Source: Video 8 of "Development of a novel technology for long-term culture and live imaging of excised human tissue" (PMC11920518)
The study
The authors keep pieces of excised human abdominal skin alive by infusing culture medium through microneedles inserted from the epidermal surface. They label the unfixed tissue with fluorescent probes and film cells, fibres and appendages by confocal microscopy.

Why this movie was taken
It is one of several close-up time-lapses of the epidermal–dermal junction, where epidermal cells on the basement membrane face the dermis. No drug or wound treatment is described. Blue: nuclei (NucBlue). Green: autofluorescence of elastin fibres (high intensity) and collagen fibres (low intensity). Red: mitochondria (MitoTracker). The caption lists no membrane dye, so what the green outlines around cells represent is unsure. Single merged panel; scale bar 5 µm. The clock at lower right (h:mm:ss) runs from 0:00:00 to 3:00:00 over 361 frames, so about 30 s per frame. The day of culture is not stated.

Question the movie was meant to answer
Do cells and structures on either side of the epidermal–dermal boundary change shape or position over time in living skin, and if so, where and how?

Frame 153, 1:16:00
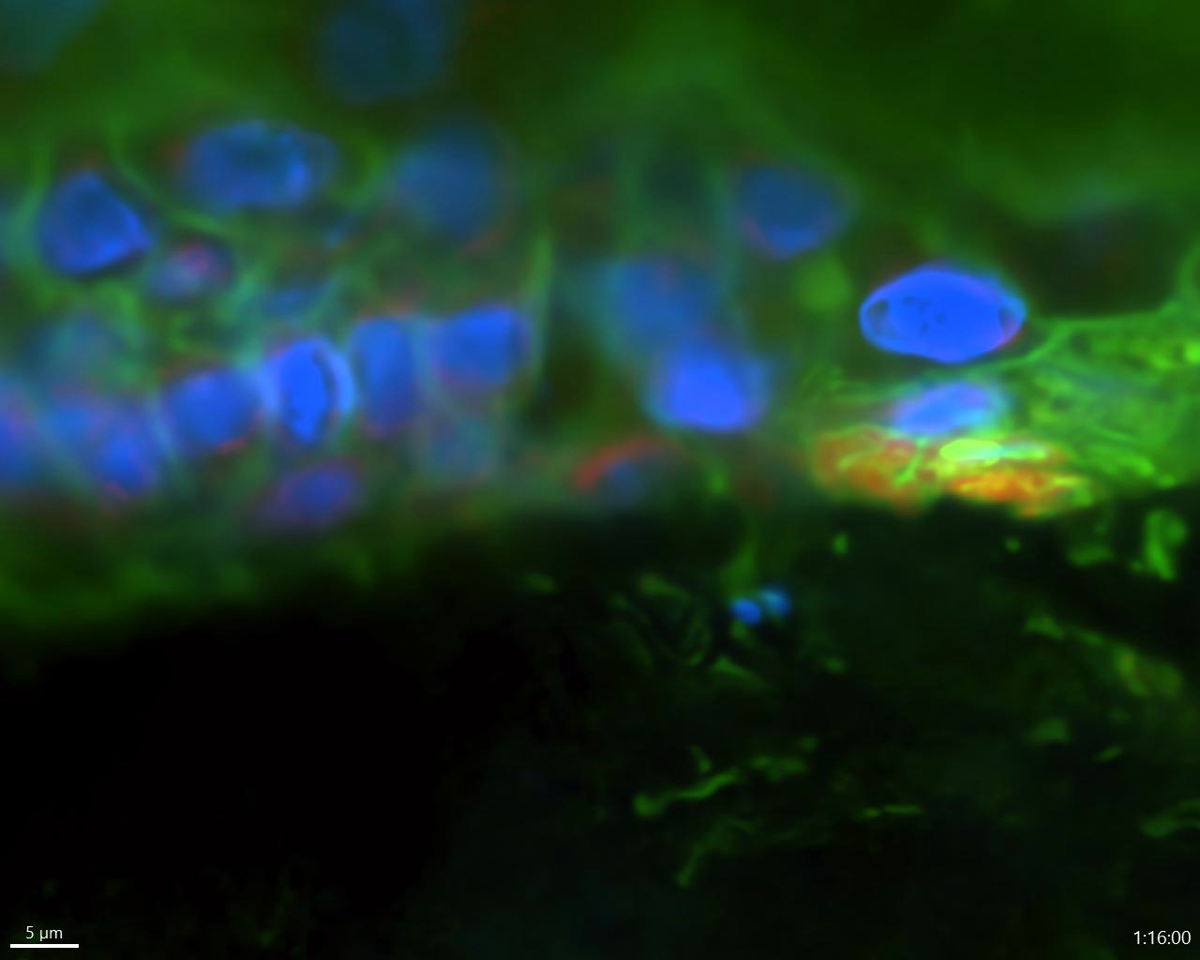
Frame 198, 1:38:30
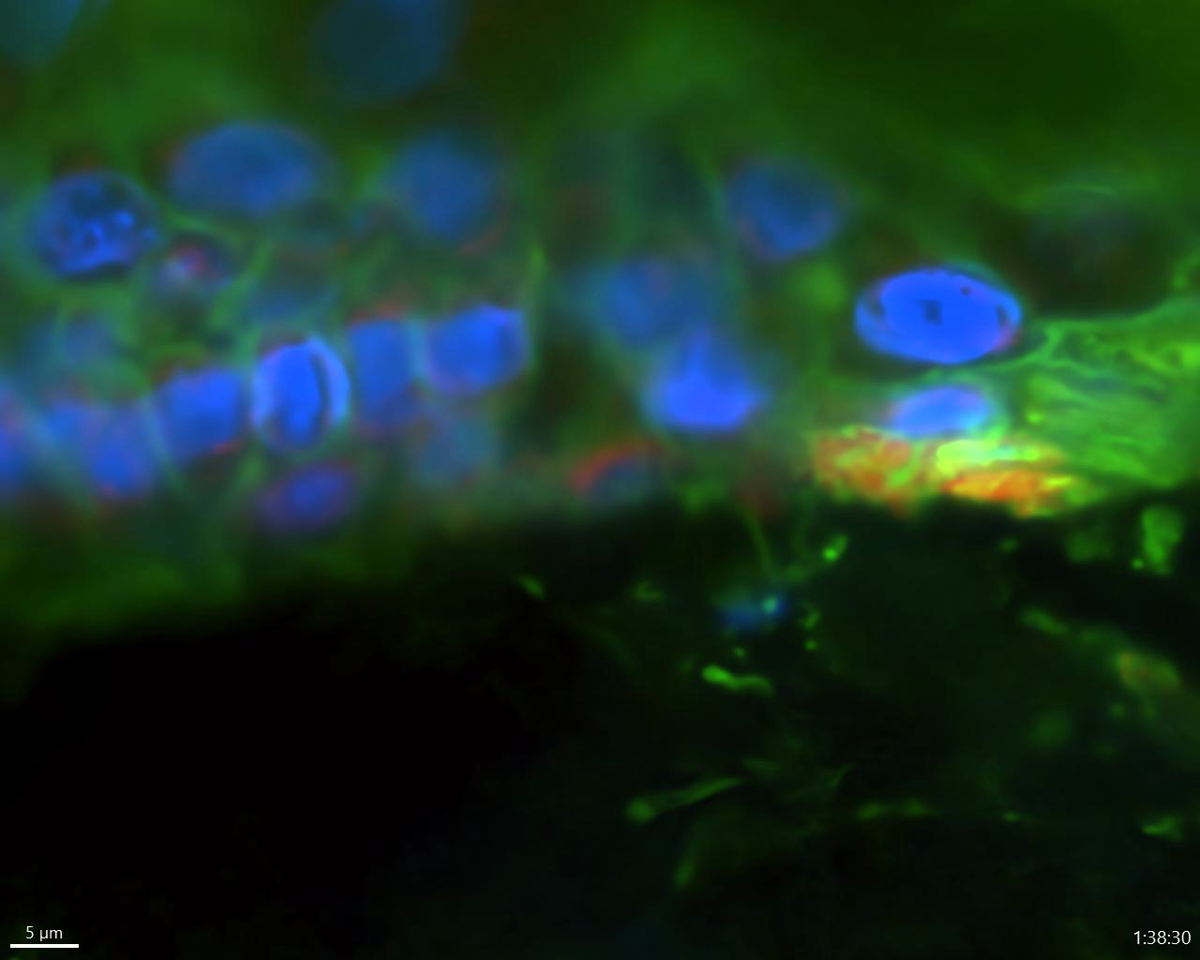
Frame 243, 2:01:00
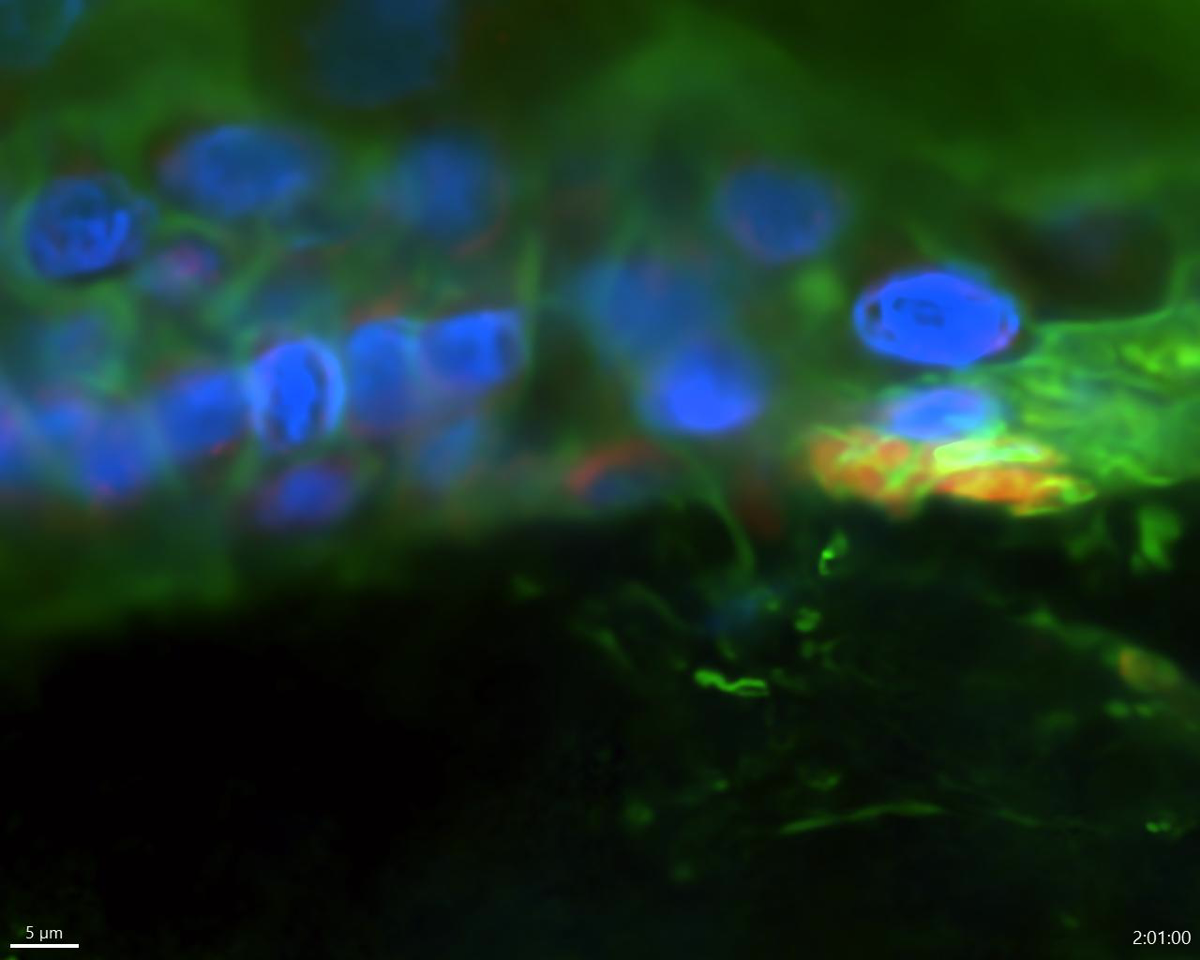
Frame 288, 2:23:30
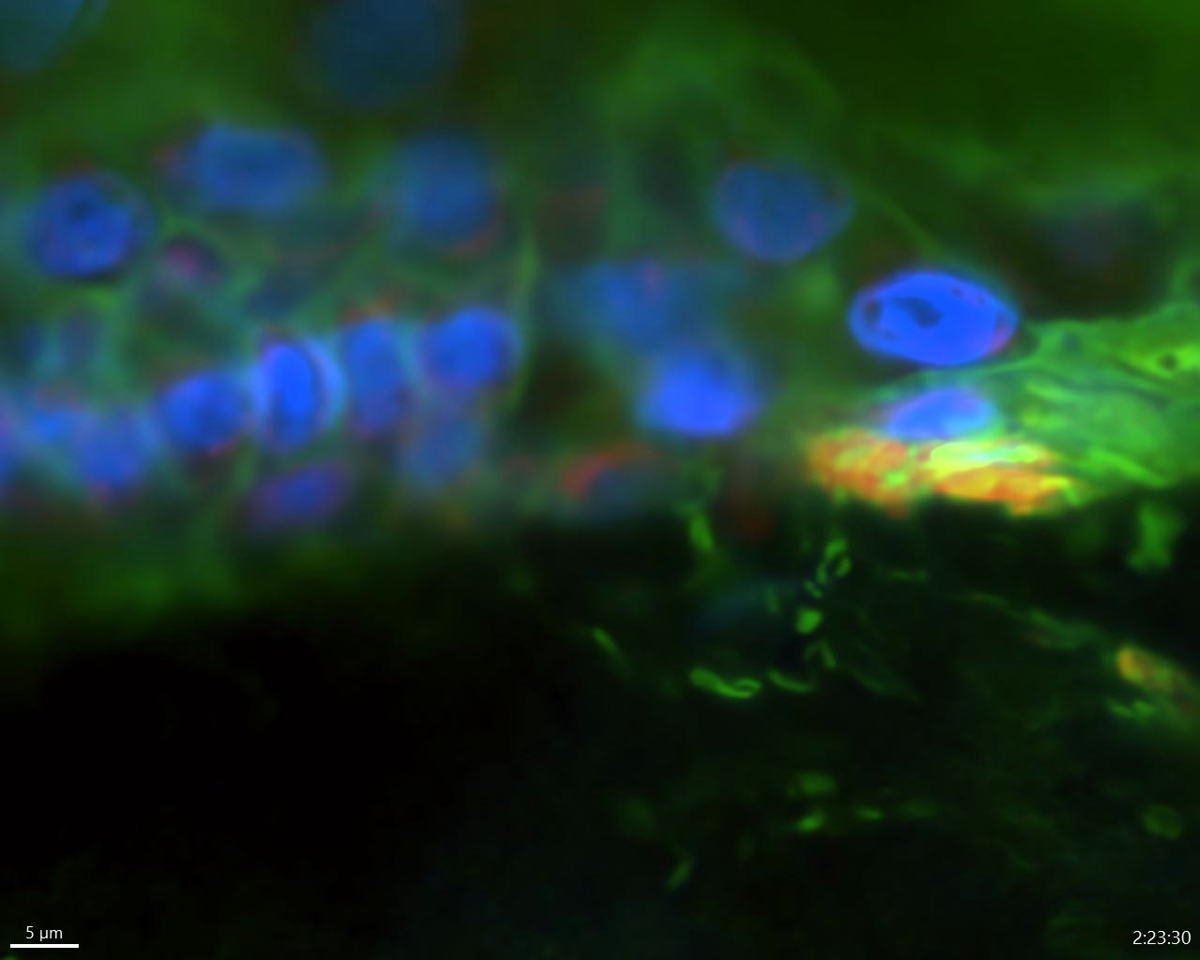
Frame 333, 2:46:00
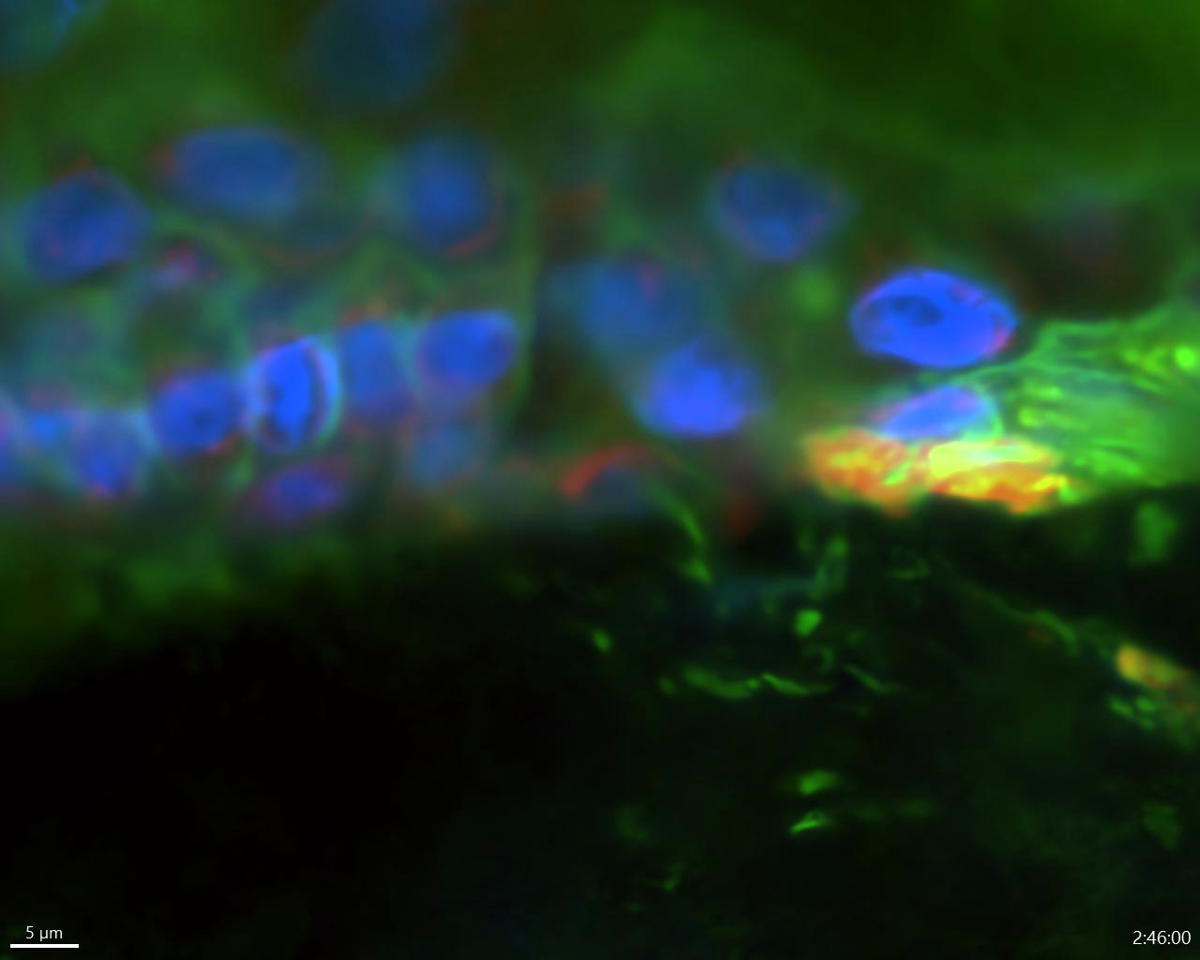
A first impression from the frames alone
A strand anchored at the basement membrane sweeps sideways and then extends its bright end into the dermis while its neighbours stay nearly still. Frames: a weak column becomes a distinct arc at about 1:20. The arc moves about 5 µm sideways by about 2:40, and a bright end advances about 3 µm into the dermis between about 2:21 and 2:44, then stops. The hook, side branch and nearby basal nuclei move about 1 µm or less. Known: fine elastic fibres insert into this basement membrane and are not expected to be motile by themselves. Inference: a pulled or released fibre, a thin cell process (melanocyte, dendritic cell, fibroblast or nerve ending), or an oblique fibre sliding through the section.

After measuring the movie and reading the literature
Shifting strand under the epidermis: movement or focus drift
In one movie of living human skin a thin green line below the epidermis shifts about 5 µm sideways and its bright part then lengthens; it looks like one wall of a pocket holding mitochondria, and a single-plane movie cannot tell real movement from tissue sliding through focus.

No test in this movie can separate movement from focus drift: there is no z-stack, fixed control or membrane dye. What follows concerns one strand in one movie.

Seen: under the basal row a fine green arc moves left about 5 µm in about 58 minutes, then nearly stops. At frames 276-281 a bright body appears at its top, and its lower edge descends about 5 µm by frame 329, then holds. Noise, duplicate frames and epidermal in-plane drift do not explain this. Neighbours are mostly still in the plane (77 of 89 patch tracks moved 0.7 µm or less in 50 frames), but several patches beside the strand share part of the early leftward shift.

Also seen, and missed before: a second line on the right stays fixed at 2 of 3 heights while the arc leaves it, the gap growing from 2.3 to 6.5 µm by frame 274; a MitoTracker-red body lies between and shifts left with the arc. Later frames show a U-shaped rim around a dark hollow. I infer that the arc is one wall of a pocket or process rather than a free fibre. The bright end has a fainter tail ahead of it in about 4 of 6 frames, which speaks against simple tip growth.

Untested: the cause. For drift through focus: the dermis settles strongly at the start, low-dermal patterns are still being replaced during the finding, the NucBlue bodies fade and the hook lengthens in place. Stillness in the plane says nothing about depth. Against drift: epidermal nuclei and right dermis are almost steady while the bright end advances; three abrupt local changes, and the arc's acceleration, have no counterpart elsewhere at those times; nuclear areas give no consistent depth signal, and the nucleus nearest the strand shrank 7%. In Video 9, two of three dermal fibres could be followed sliding towards the epidermis while four of four nuclei stayed within 17 px. That proves relative tissue movement there, but in the plane, so it supports passive strain as much as drift.

I favour an oblique structure sliding through the section, at only about 0.5; a moving process 0.28; passive strain 0.17.

The paper titles this movie as movement of an elongated structure of the basement membrane and says such structures moved actively. It does not track this strand, shows it in no figure, and reports no focus control in the passages read. The finding is a measured instance of the paper's own claim, with a caution. Small z-stacks every few minutes, in live and fixed slices, would decide.

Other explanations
1. Real local movement of a living process or pocket, basal or dermal (the paper's reading), about 0.28. For: red body inside shifts with the wall; right wall fixed; local jumps; late motion under near-steady focus. Against: no membrane dye or z-stack; nearby features still entering focus; cell identity unknown.
2. Passive strain: a fibre pulled or slipping loose as the dermis settles, about 0.17. For: Video 9 shows dermis sliding against epidermis (2 of 3 fibres tracked, 4 of 4 nuclei moved 17 px or less); abrupt local changes; shared leftward drift of some early neighbours. Against: most neighbours hardly move; sweep mostly smooth.
3. Isolated motile process (nerve, melanocyte, dendritic cell) or growing fibre, about 0.05. For: no specific evidence, no marker. Against: it borders a red-containing profile, and the bright tip has a faint line ahead of it.
4. Noise, in-plane stage drift or splicing: excluded (ridge continuous over >100 frames; drift under 2 px; no duplicates).

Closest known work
PMC11920518 (source, opened): same movie, same class of movement, read as active extension. What is left as new is only the measurement of one strand, the pocket geometry (fixed second wall, red body) and the missing focus control. PMC7318612 (opened, passages only): focal-plane shifts of up to 5-8 µm in single-plane movies create false signals; same kind of artefact, but mouse brain and intensity rather than shape. PMC7576353 (abstract only): sample drift in Drosophila explants. PMC11621341 (abstract only): microfibril networks in human skin, no movement. Seven searches found no other time-lapse of strands at the human epidermal-dermal junction; the search covers only open titles and abstracts.

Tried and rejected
Duplicate or spliced frames: none. Stage drift: epidermal shift under 2 px in the window. One global focus step behind the jumps at ~161, ~219, ~276-282: rejected, no peak in epidermis, right or low dermis; a separate local step near frame 100 in the orange patch shows that local jumps are not unique to the strand. NucBlue drop as trigger of the sweep: rejected, the arc passes smoothly through it. Block matching as proof of stillness: limited, blind to depth. Nuclear area as a depth measure: failed as a test, inconsistent between nuclei. Third fibre in Video 9: track lost, match 0.33.

